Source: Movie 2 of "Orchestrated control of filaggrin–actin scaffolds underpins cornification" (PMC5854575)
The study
The authors use confocal and super-resolution microscopy to examine how the protein filaggrin, stored in keratohyalin granules, is organised in human epidermis and in cultured keratinocytes as they differentiate.

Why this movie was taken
It is the live counterpart to images of fixed cells. Cultured normal human epidermal keratinocytes, with no drug treatment, were moved from 0.06 to 1.5 mM calcium, which induces differentiation. Antibodies were delivered into the living cells with a lipid reagent at low calcium. Green is filaggrin (G-20 antibody, Alexa Fluor 488); blue is nuclei (Hoechst). Single panel, 3D reconstruction of confocal stacks (planes 300 nm apart), one stack per hour, covering 24 h after the switch. No clock is visible in the frames seen; many frames are repeats. Any arrows were added by the authors. Scale bar 20 µm.

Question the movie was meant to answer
What happens, if anything, to the shape, number and position of the filaggrin-containing granules over time after the calcium change?

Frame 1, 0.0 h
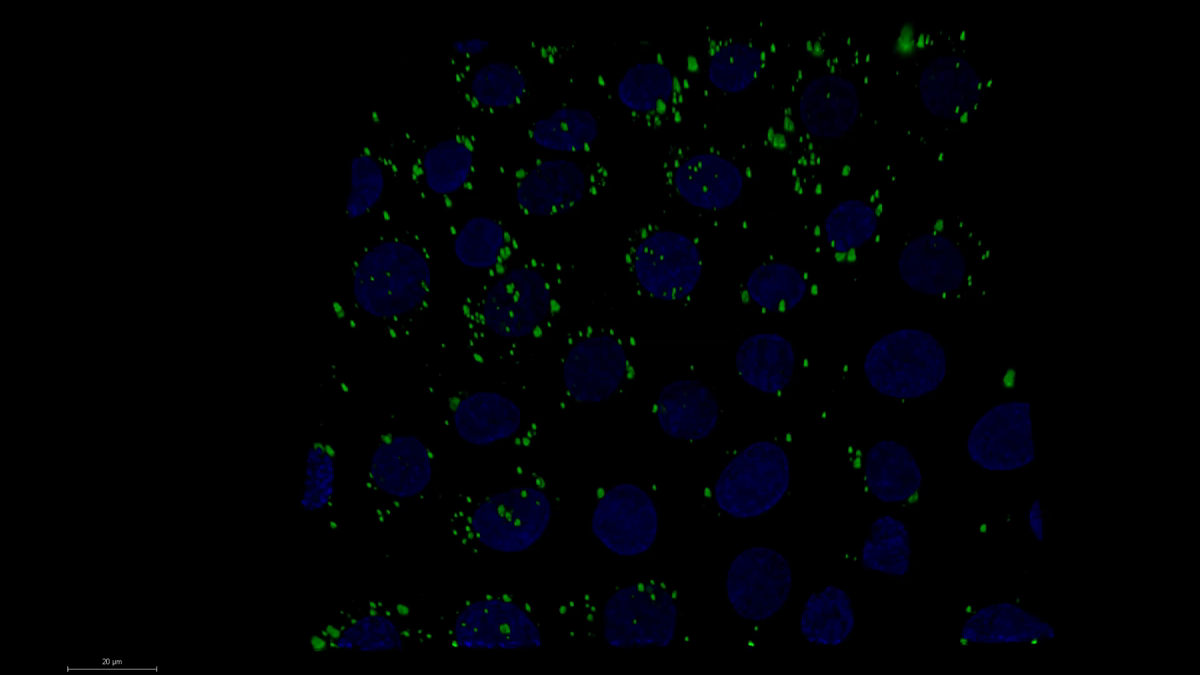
These are cultured human epidermal keratinocytes, the cells that build the skin barrier. In epidermis, cells leaving the basal layer meet rising calcium, which signals through the calcium-sensing receptor and PKC and stabilises cadherin junctions, switching on late differentiation genes. Among their products is profilaggrin, a large, histidine-rich, phosphorylated precursor that collects in membraneless keratohyalin granules. In skin it is later dephosphorylated and cleaved to filaggrin, which bundles keratin and is finally degraded to moisture-retaining amino acids. The switch from 0.06 to 1.5 mM calcium imitates the first step and asks whether the granules grow, multiply, fuse or move.

At the start, many cells already hold filaggrin-positive bodies, from specks to clumps about 2 µm across, so the culture is not a blank slate; some low-calcium keratinocytes probably begin differentiating spontaneously. The bodies gather around nuclei, often on one side, and those overlying nuclei could lie above, below or inside them in this view. Load differs greatly: some cells carry dozens, while several neighbours have almost none, reflecting uneven differentiation or uneven antibody uptake. Because lipid carriers often enter by endocytosis, some perinuclear puncta may be antibody trapped in endosomes rather than keratohyalin. Most nuclei are smooth and oval, consistent with living cells far from cornification.

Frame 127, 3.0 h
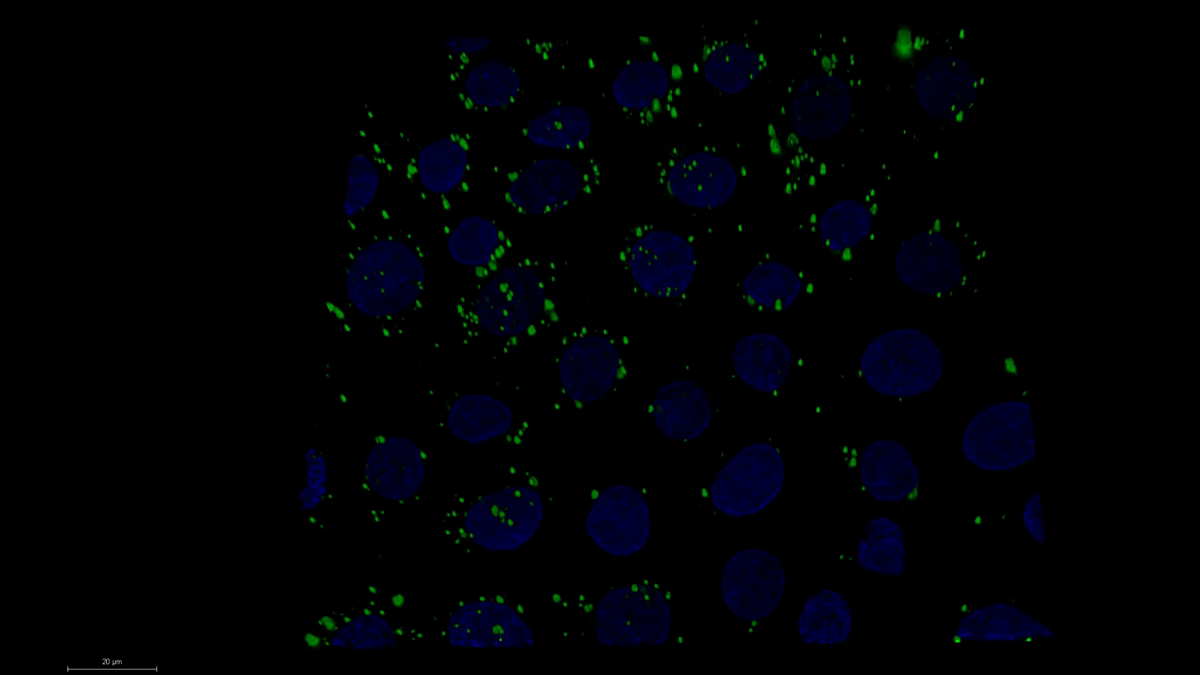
The keratinocytes keep their filaggrin bodies almost unchanged over these first hours. Around most nuclei the same bodies sit in the same arrangement, such as the row of three or four over one oval nucleus, and the whole field shifts together, which looks like drift. Lightly loaded cells remain so.

The exceptions are local. A faint clump beside one nucleus has nearly vanished, a body now shows at the lower edge of a neighbouring nucleus, and a few loose groups have rearranged. Loss, movement or a change of focal depth could explain each, and no fusion is clear.

Such persistence suggests bodies held in place, probably by the keratin network, and somewhat weakens the endosome idea, since endosomes usually travel within minutes; stalled endosomes or lysosomes remain possible. A lag is plausible, because new profilaggrin must be transcribed and translated, and antibody loaded beforehand may miss it. The nuclei also barely move relative to one another, as expected if calcium-stabilised junctions restrain the cells.

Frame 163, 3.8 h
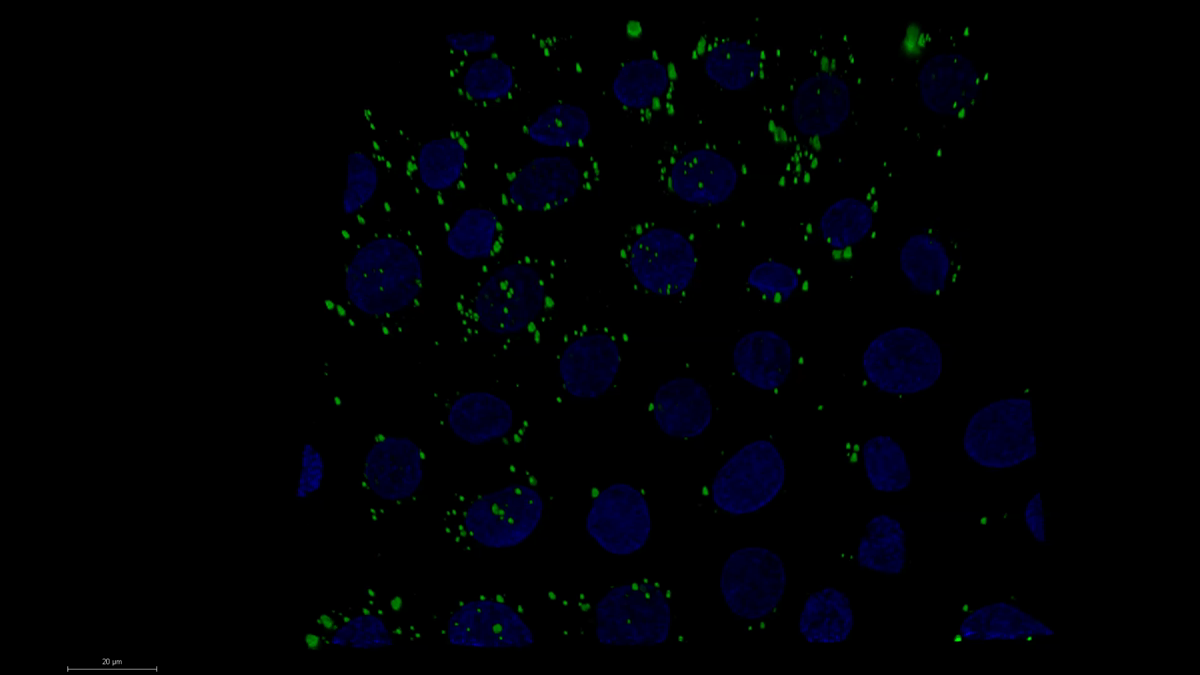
Three keratinocytes begin to shrink their nuclei, each losing about a quarter of its outline area, while most filaggrin bodies stay where they were. Hoechst signal rises by roughly 30–65% in these three and by only about 6% in other nuclei, so compaction or rounding up is more likely than a simple clipping of depth, though refocusing could also brighten a nucleus. In differentiating rat keratinocytes a minority of nuclei shrink abruptly within 40 minutes by a step that needs actomyosin [PMC8184862]; stress from the delivery reagent, dye or light is another possible cause here.

The pattern over the heavily loaded nuclei is recognisable body for body, and lightly loaded cells gain no clear new ones, which fits the expected lag in new synthesis. Local losses make interior bodies about a tenth fewer. One cell loses the clump beside its nucleus, the group below a small nucleus thins, and an isolated large body disappears. One nucleus that shrinks also loses an adjacent body. Elsewhere a large body appears near the edge of the culture view, and a loose cluster rearranges. No body can be followed through fusion or dissolution, and depth sampling may contribute to these losses, so they are not yet evidence of filaggrin processing.

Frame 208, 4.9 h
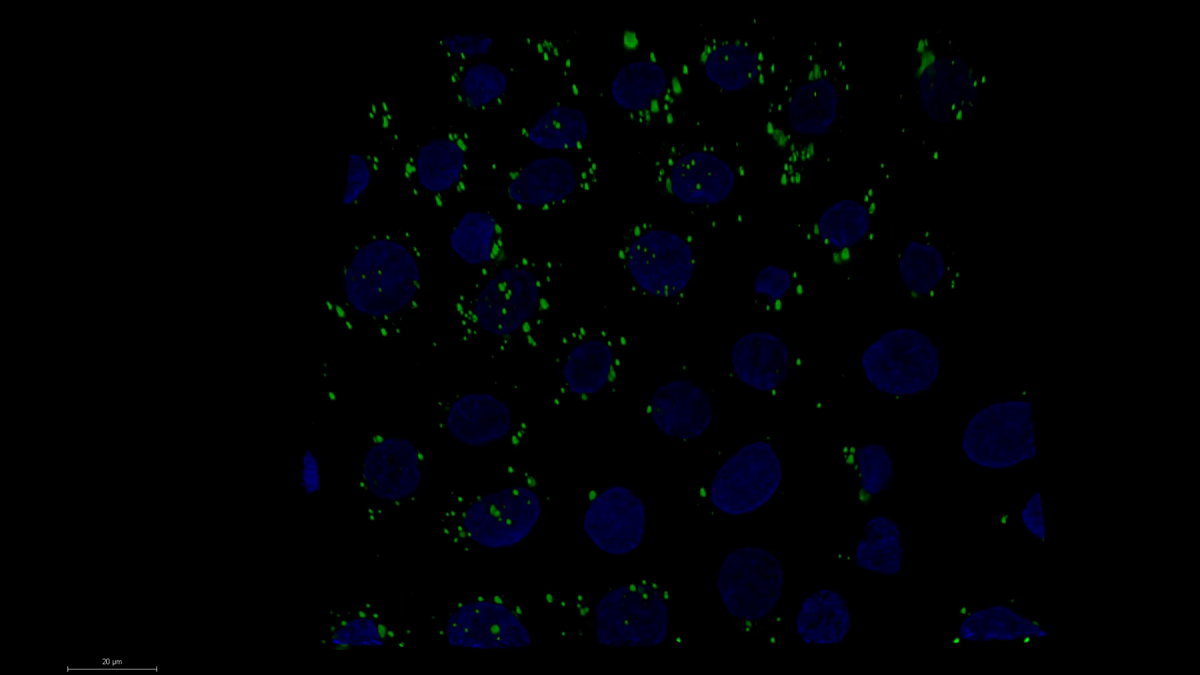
Nuclear shrinkage deepens in the cells that began it and starts in at least one more, while most filaggrin bodies keep their places. The small nucleus near the middle loses another third of its area, yet the three or four bodies beside it stay put. Another nucleus narrows to a crescent and a diffuse body appears at its lower tip, while a newly affected nucleus loses about a third of its area and bodies show along the flank it vacated. None of these nuclei brightens with Hoechst in this interval. For those that brightened as they first narrowed, this second loss could be further volume loss, tilting or clipping; continuing chromatin condensation is not shown, but early compaction is not excluded either. Because neighbours shrink at different times, a single shift in sampled depth is a poor explanation for all of it, though nuclei at differing heights could be clipped in turn. It could also reveal bodies previously out of range, so those beside the narrowed nuclei are not clearly new granules.

At the culture's edge, one cell loses several large bodies and a loose row tightens into a cluster, through regrouping or replacement. Lightly loaded cells mostly stay so: five hours of calcium has brought no general rise in granule number, and no fusion is visible.

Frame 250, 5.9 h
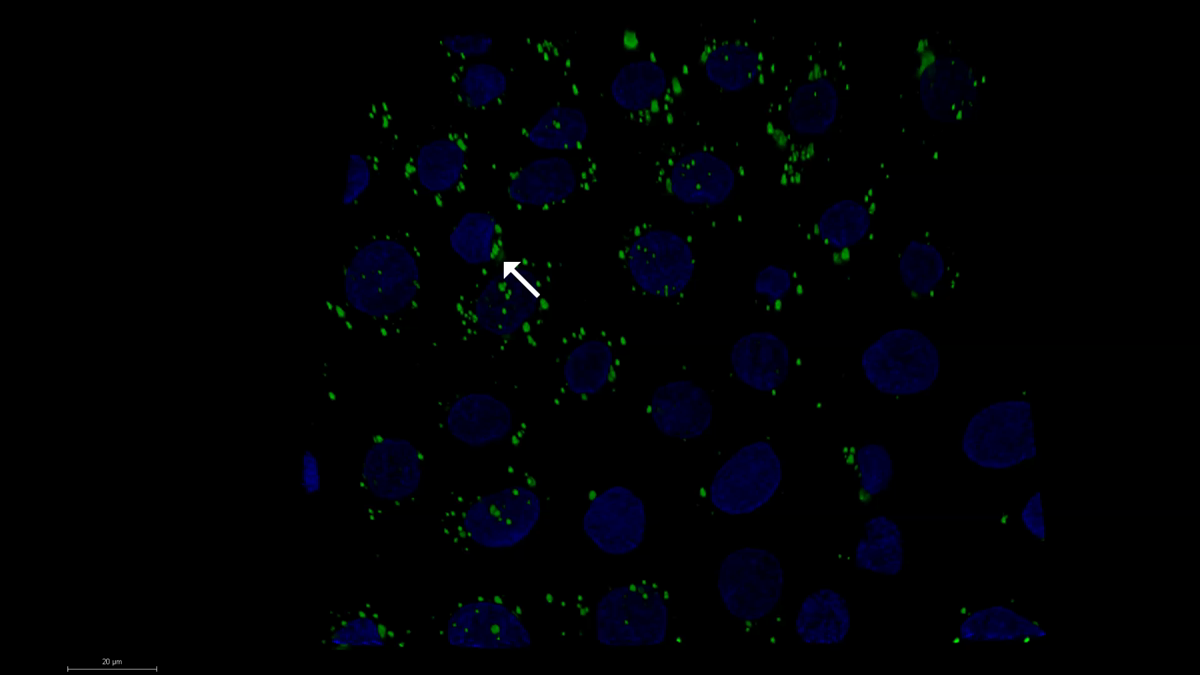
The keratinocytes show no resolvable change: every filaggrin body and nucleus keeps its shape and place. Such an exact match probably means the same hourly stack is being held, so it adds no evidence that the bodies are stable.

The authors' arrow now singles out the filaggrin cluster pressed against one side of a nucleus, beside the heavily loaded neighbour. Here several bodies crowd into an elongated patch with a more diffuse tail, and the nucleus looks flattened along that side. Crowded granules, or the keratin and actin around them, could be pressing on the nucleus. Alternatively, the nucleus may have tilted or retracted, leaving the bodies along its vacated edge, or part of it may lie outside the captured depth. The diffuse tail could be granules merging or dispersing, or simply bodies too close to resolve. A still cluster cannot separate these; later changes in its outline or in the nucleus might.

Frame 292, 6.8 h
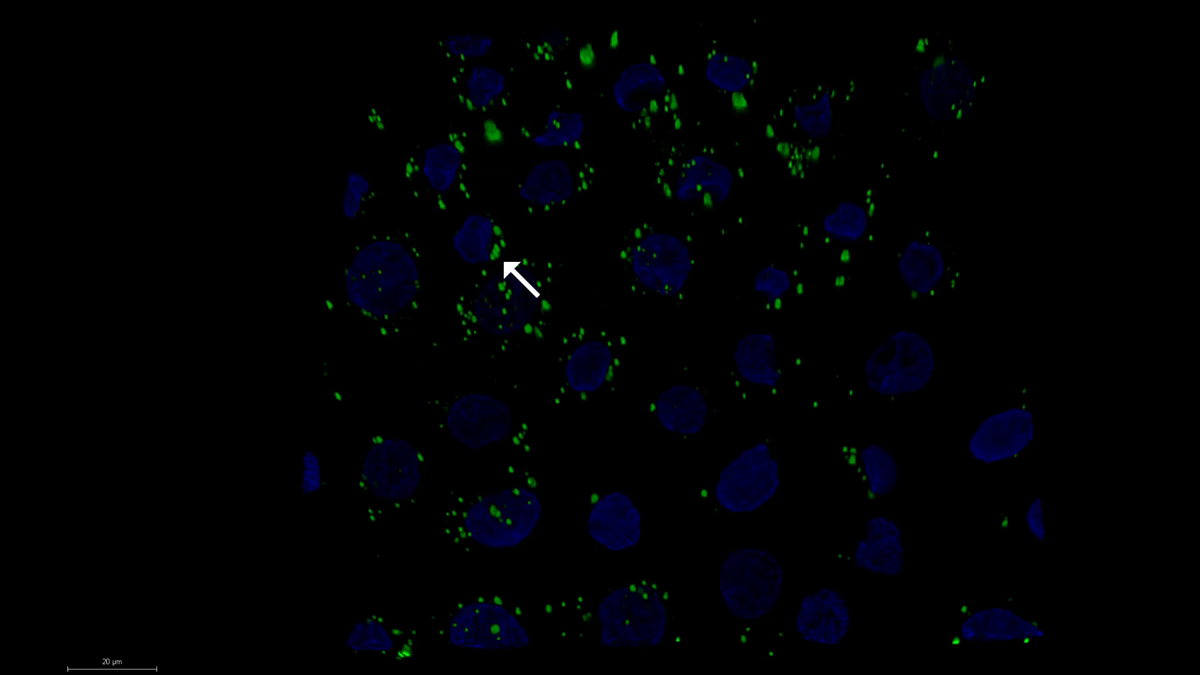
Nuclear shrinkage now spreads through the culture: in the last hourly step about eight of twenty interior nuclei each lose more than 15% of their outline area, the largest wave so far, and several become indented. Filaggrin bodies largely stay in place, some ending up in or beside the hollows. One heavily loaded cell's nucleus first shows a shallow groove, then a notch with a large body at its mouth. Another nucleus becomes a crescent facing its granule group, and a third, already notched early in the interval, sits above a regrouped cluster.

In skin, keratohyalin granules are reported to deform nuclei by crowding [PMC12468283], so pressure is possible. Yet two lightly loaded cells also develop a notch or hollow with no granule there, so granules cannot be the only cause. Actomyosin-driven shrinkage during differentiation, loss of cell volume, or injury from imaging and antibody delivery are alternatives. Hoechst does not brighten consistently, so condensation is not shown for this wave, and a changing depth range could still cut some nuclei open.

At the arrow, the diffuse tail resolves into separate bodies beside a still-flattened nucleus, arguing against merger there. A few large bodies appear near other nuclei without a traceable origin. Most lightly loaded cells still gain none.

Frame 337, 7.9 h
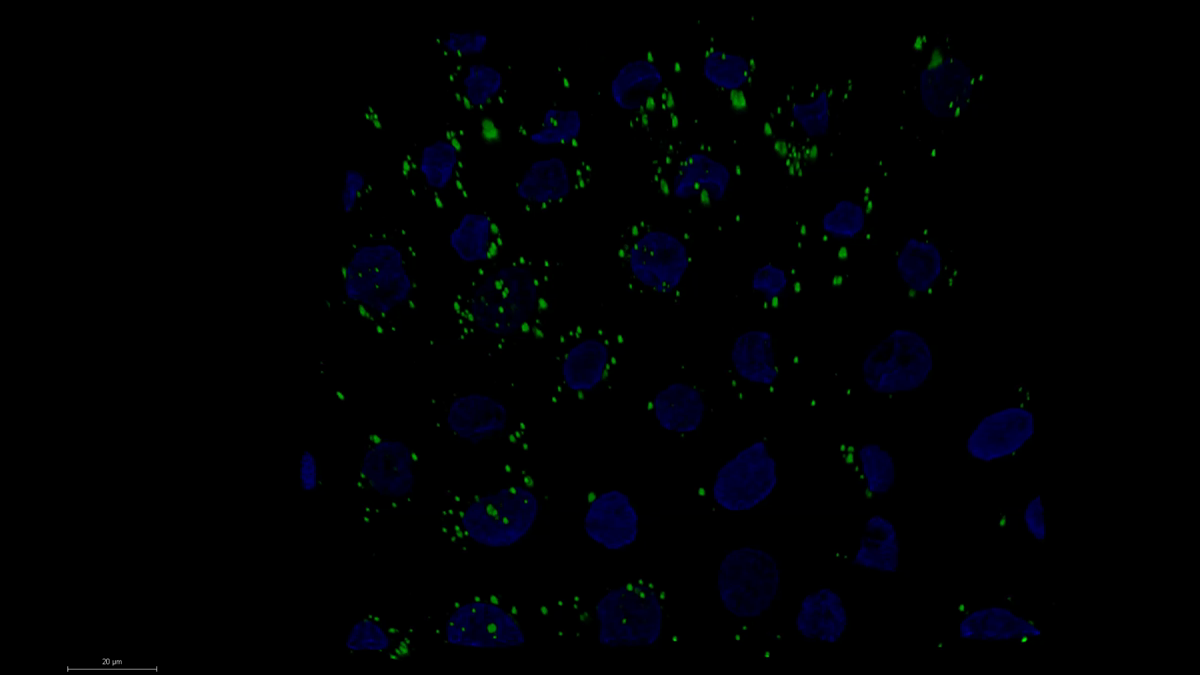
The wave of nuclear shrinkage reaches further keratinocytes while nearly all interior filaggrin bodies stay in place. The large round nucleus with scattered specks loses about a tenth of its width and a fifth of its area and turns scalloped, yet the specks over it keep their arrangement and those around it stay put, so the envelope seems to retract from held bodies rather than being pushed in by arriving ones. Three other nuclei each lose about a quarter to a third of their area. One of them, in a lightly loaded cell, changes from a notched nucleus to an arch around a hollow with no granule inside, strengthening the case for cytoskeletal tension, volume loss, tilting or a clipped depth range over granule pressure alone.

The previously arrowed cluster remains a row of separate bodies against the flattened nuclear side, with no clear merger or further indentation.

At the edge of the imaged volume, two large bodies and a speckled group vanish together, while a clump over a dim nucleus becomes more distinct. Such opposite changes fit altered depth sampling at least as well as granule dissolution and growth. Eight hours in, interior granule number shows no rise and is about a fifth below its starting value.

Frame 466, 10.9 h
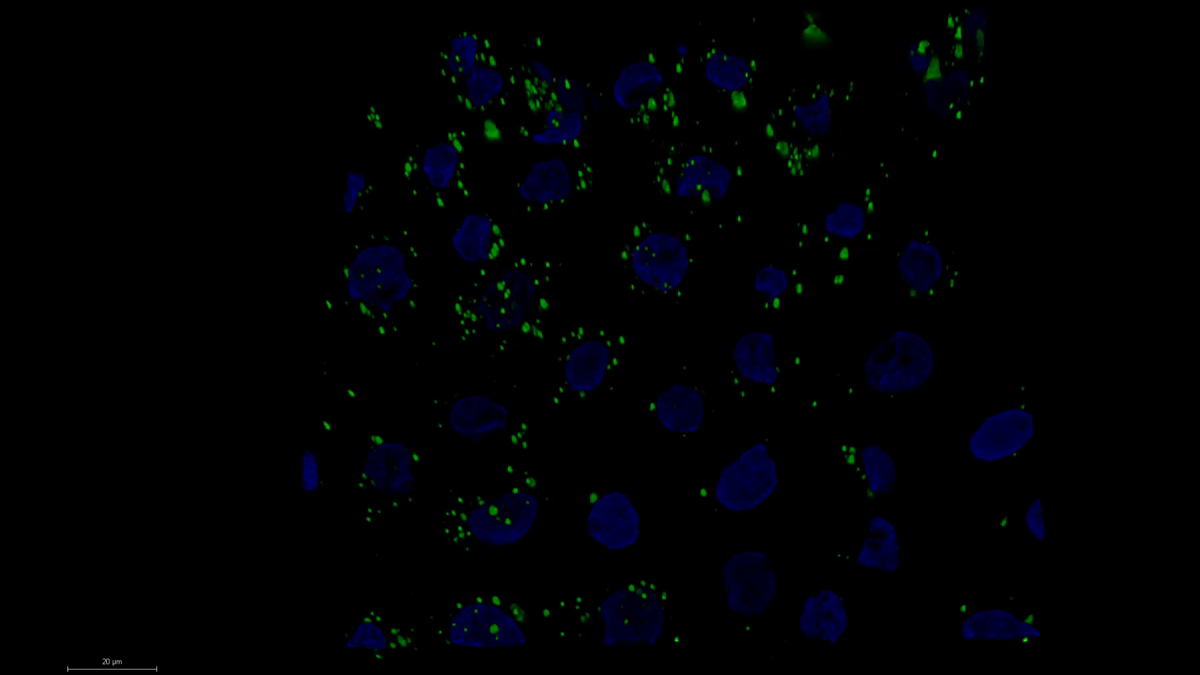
The culture gains several filaggrin-loaded cells along one edge, but these cells are probably entering the captured volume rather than making granules. By 8.9 h a dense patch about 10 µm across appears beside a crescent nucleus, and by 9.9 h another loaded group and a diffuse body appear further along. Nuclei emerge with both groups. Building so many bodies within an hour or two would be fast for new profilaggrin, and interior cells show no parallel rise.

Within the first newcomer, a few coarse clumps give way by 9.9 h to many smaller, separate bodies while its nucleus becomes clearer. Granule break-up or dispersal is possible, but a different depth through the same cell would look alike.

Elsewhere, granules hold their positions, including the row against the flattened nucleus. One nearly granule-free nucleus narrows and loses most specks below it, and the heavily loaded cell's dim nucleus also narrows under a largely unchanged pattern, again separating nuclear outline from granule movement. Little changes after 9.9 h.

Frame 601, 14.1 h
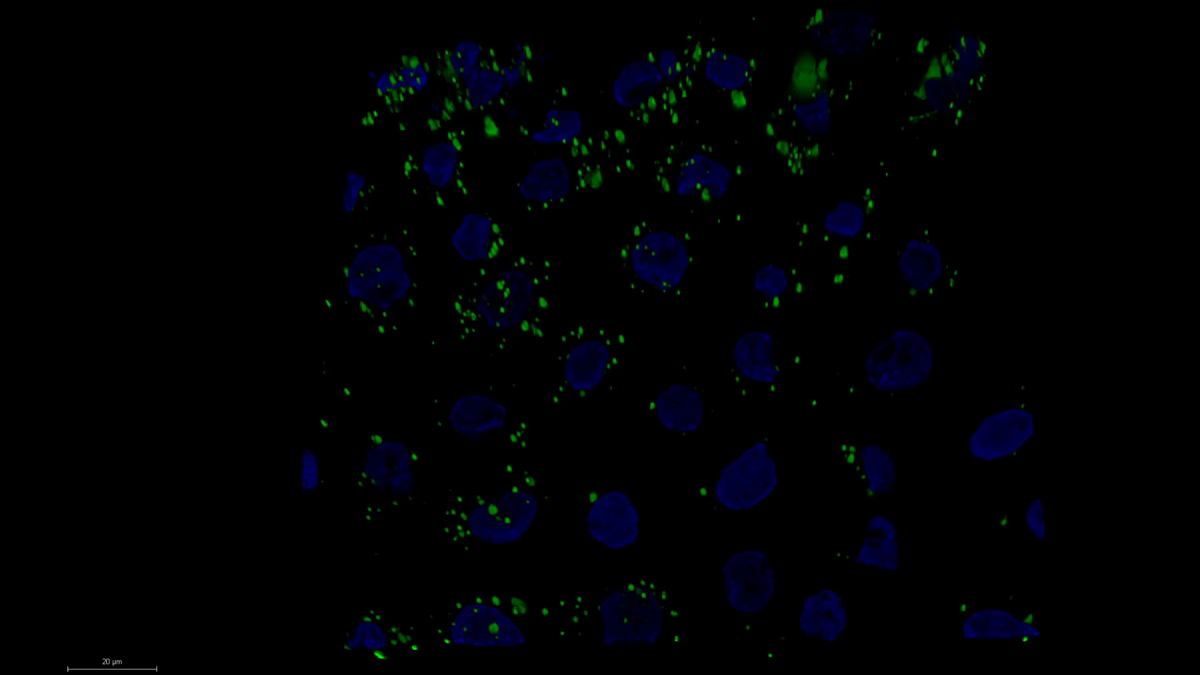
The arrowed filaggrin body, near the culture's edge, first lengthens as a smooth plume and by 14.1 h is a diffuse mass about 7 µm by 5 µm, abutting the nucleus next to it. The authors use this arrow for a granule aggregate releasing filaggrin-positive material. The mass dwarfs ordinary granules, so release or merging of stored filaggrin is possible. However, no discrete granules are seen joining it, no material is seen spreading from it into the cell, it reaches that place in jumps, and another nucleus appears behind it. More of the same cell layer entering the captured volume, or an antibody aggregate, remains plausible.

The same edge gains other loaded cells, including a nucleus covered with bodies. The dense patch beside the crescent nucleus disappears by 11 h, which weakens the earlier idea of granule break-up. Between 13.6 and 14.1 h a diffuse clump and many bodies appear beside a previously sparse nucleus; so sudden a gain suggests imported or newly sampled granules rather than synthesis.

Interior cells barely change, their nuclei no longer shrinking, and the row against the flattened nucleus persists. Fourteen hours of calcium still brings no culture-wide increase.

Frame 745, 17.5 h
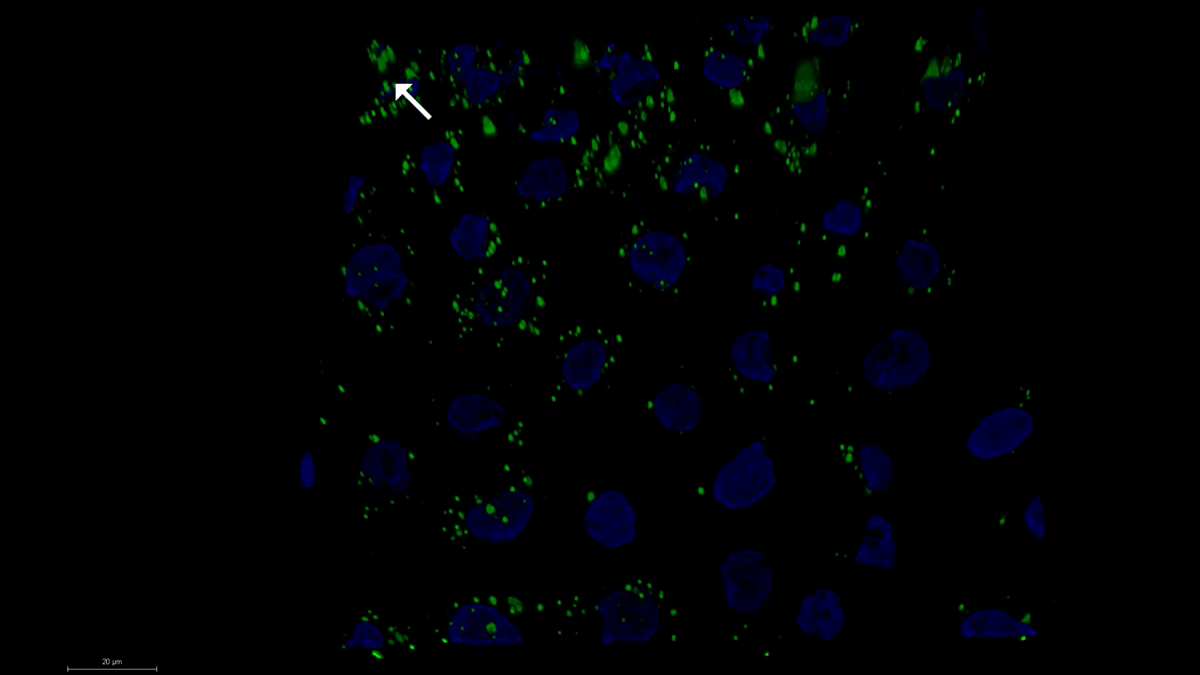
One keratinocyte now holds a filaggrin mass roughly 6 µm long within its loose granule group, possibly through coalescence of stored filaggrin. Up to 14.7 h the group contains a smaller diffuse body; by 15.2 h the larger mass lies several micrometres away, with fine bodies still around it, and it persists to 17.5 h. Granules are not seen joining it, so movement of a pre-existing mass into the captured depth remains possible.

The earlier giant mass at the culture's edge fades by 15.2 h, then returns by 16.4–17.5 h. Such recovery argues against irreversible dispersal and favours changing depth or position.

In the newly arrowed corner cell, the granule-covered nucleus dwindles to a remnant while filaggrin appears as coarse clumps alongside. Nuclear breakdown accompanies cornification in skin, but here another nucleus emerges along the same edge and no condensation is evident, so tilting or leaving the volume is likelier.

Interior granules stay put, again without a general increase.

